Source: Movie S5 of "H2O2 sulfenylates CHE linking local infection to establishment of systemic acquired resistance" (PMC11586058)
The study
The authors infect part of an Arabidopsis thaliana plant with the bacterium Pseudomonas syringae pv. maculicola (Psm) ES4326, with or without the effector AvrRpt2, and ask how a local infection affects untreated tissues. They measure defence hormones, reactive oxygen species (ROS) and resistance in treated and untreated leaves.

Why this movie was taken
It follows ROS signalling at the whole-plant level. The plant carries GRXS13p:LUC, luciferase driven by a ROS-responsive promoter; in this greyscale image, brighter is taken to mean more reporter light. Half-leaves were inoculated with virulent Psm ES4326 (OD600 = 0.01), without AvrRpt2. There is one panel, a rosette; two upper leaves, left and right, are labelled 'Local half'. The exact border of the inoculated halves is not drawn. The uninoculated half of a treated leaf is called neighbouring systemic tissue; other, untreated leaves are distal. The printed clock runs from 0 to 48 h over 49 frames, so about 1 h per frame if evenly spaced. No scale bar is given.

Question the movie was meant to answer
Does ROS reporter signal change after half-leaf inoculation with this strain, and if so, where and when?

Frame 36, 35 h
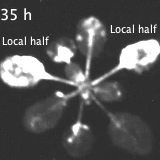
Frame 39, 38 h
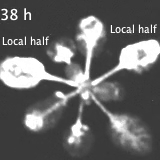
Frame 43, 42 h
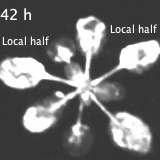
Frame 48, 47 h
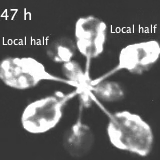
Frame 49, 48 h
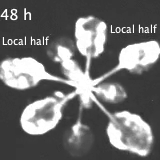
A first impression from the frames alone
Distal activation travels as a band with a dark interior behind it. Seen: the lower-left leaf saturates at its tip by 37-38 h. Bright tissue then advances toward the base along both margins and nearly encircles the blade by 45 h, while a dim interior opens from about 41-42 h and enlarges. The upper leaf's tip gap and the lower-right leaf's dim interior look similar. Neighbouring tissue is off, on and off again in order, which is what an excitable wave with a refractory phase would give, and is hard to explain by simple diffusion of a signal that accumulates. Inference: ROS or salicylic acid feedback could drive the front, and induced glutaredoxin or redox recovery could end it. Local luciferin depletion in the tissue that glowed first is the main rival.

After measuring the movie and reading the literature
Untreated leaves light up, then dim inside
In one Arabidopsis plant, a day and a half after two other leaves were half-inoculated, a defence-reporter glow spread through three untreated leaves and then partly faded in their interiors while most edges stayed bright, but in two of the three leaves the first-lit tissue was not the quickest to fade, so it does not look like a simple passing wave.

What cannot be tested here comes first: no luciferin re-application, constitutive-luciferase plant, unsaturated image or mutant exists for these leaves, so the cause of the dimming is open. What follows is three leaves of one plant.

From about 33-37 h after two other leaves were half-inoculated, midribs, veins or tips of three untreated leaves light, and the glow fills the blades. In the lower-left leaf it saturates at the tip, advances down both margins and almost rings the blade while the middle dims. That middle was not skipped: most of it had been bright. The first reader saw something real in 3 of 3 leaves. A shared background step at 36 h, also in Movie S6, cannot make interior fall while margin rises.

Three corrections follow. The interior falls to about 40-45% of displayed peak; in both lower leaves it stays well above baseline. The lower-right leaf starts at its base, not its tip. And fading does not generally follow lighting. Compared seven hours after lighting, none of 186 first-lit pixels in the lower-left leaf had faded, against 59 of 183 lit next; the lower-right leaf leans the same way (24/145 against 52/94). Only the upper leaf leans toward first-lit, first-faded, and weakly. Raw correlations do favour that order, but late pixels had little time to fade. A refractory band of fixed width is therefore not supported.

Position matters, clearly in one leaf. Among lower-left pixels lit late and compared at equal age, 0 of 96 near the margin had faded against 86 of 161 deep inside; the other leaves have too few margin pixels to decide.

Used-up luciferin is the main rival: it was sprayed once. Simple use-up fits poorly, since most long-saturated pixels remain saturated and the lower-left tip outlasts its mid-blade. Clipping hides decline, and uneven spray or uptake could itself give a margin-interior difference; I give it about 30%.

My preferred account, at about even odds, is inference: a vein-delivered signal turns the reporter on, and it turns down sooner in some tissue. A related glutaredoxin gene is transiently induced by salicylic acid.

It repeats in 0 of 3 other reporter movies; S6 reaches only the first stage, and large distal blades in S3 and S4 stay dim. The paper gives arrival times and already proposes relayed H2O2 and feedback; Fig. 4 and Fig. S7 do not plot this reporter and stop by 32 h. Ten searches surfaced no report of this pattern, though coverage is partial.

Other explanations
1. Luciferin or other luciferase-substrate limitation, including uneven spray (about 30%). For: sprayed once, one day before imaging. Against simple use-up: pixels saturated >=24 frames that are still saturated at frame 48 number 1216/1549 in S5 and 1129/1363 in S6; LL pixels that fell had less displayed light in frames 37-48 than those that did not (1202 v 1734; clipped and biased because the others were still glowing); first-lit LL tip outlasts mid-blade. Uneven supply or uptake is not excluded, and could itself make a margin-interior difference.
2. Excitable ROS/SA wave with refractory band (about 10%). For: upper-leaf order; sharp LL front. Against: first-lit pixels most durable in LL and among the more durable in LR; no return to baseline; no test of re-excitation or of front collision.
3. One-way front or relay plus separate interior decline: compatible with the best explanation; LL front followed for only about 4 frames, so constant speed cannot be told from diffusion past a threshold or a maturity gradient.
4. Distal bacterial spread, cell death or water loss (about 5%): no blade collapse seen; bacteria not imaged.
5. Display, saturation, movement or light-cycle artefact (about 5%).

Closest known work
PMC11586058 (opened): same movie; gives arrival times, relay and feedback model; pattern and decline not described. PMC4677692 (opened, passages): nearest independent paper; GRXC9, a related glutaredoxin, rises and falls after SA; different gene, no leaf-scale pattern in what I read. Left as new: the spatial sequence in distal leaves, with interior decline, in one plant. PMC11639682 (opened, passages): ROS trigger waves at constant speed in human cells; same concept of a self-sustaining front, different system and outcome. PMC7217008 (opened, passages): luciferin treated twice before days of Arabidopsis imaging; method context. PMC9237702 (not opened): wound-triggered systemic ROS wave. PMC12607463 (not opened): review of SA reporters.

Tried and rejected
Threshold onset/offset maps and four thresholds: LL weak (0.04-0.25), upper and LR vary (0.06-0.47 uncensored; up to 0.64 with censoring), so no single rho is relied on. Pooled 'fraction fallen by onset' suggested first-on first-off; equal-age tests removed it for LL and LR and left it weak in upper. Simple luciferin use-up: not sufficient, not excluded in uneven form. Movement: rejected for LL and upper. Whole-image on/off correlations in S3, S4, S6 mix organs; not used. Positive control: the equal-age test finds fading in an S3 inoculated leaf (47% of 392 pixels at age 7). My first draft miscounted the searches; there were ten.

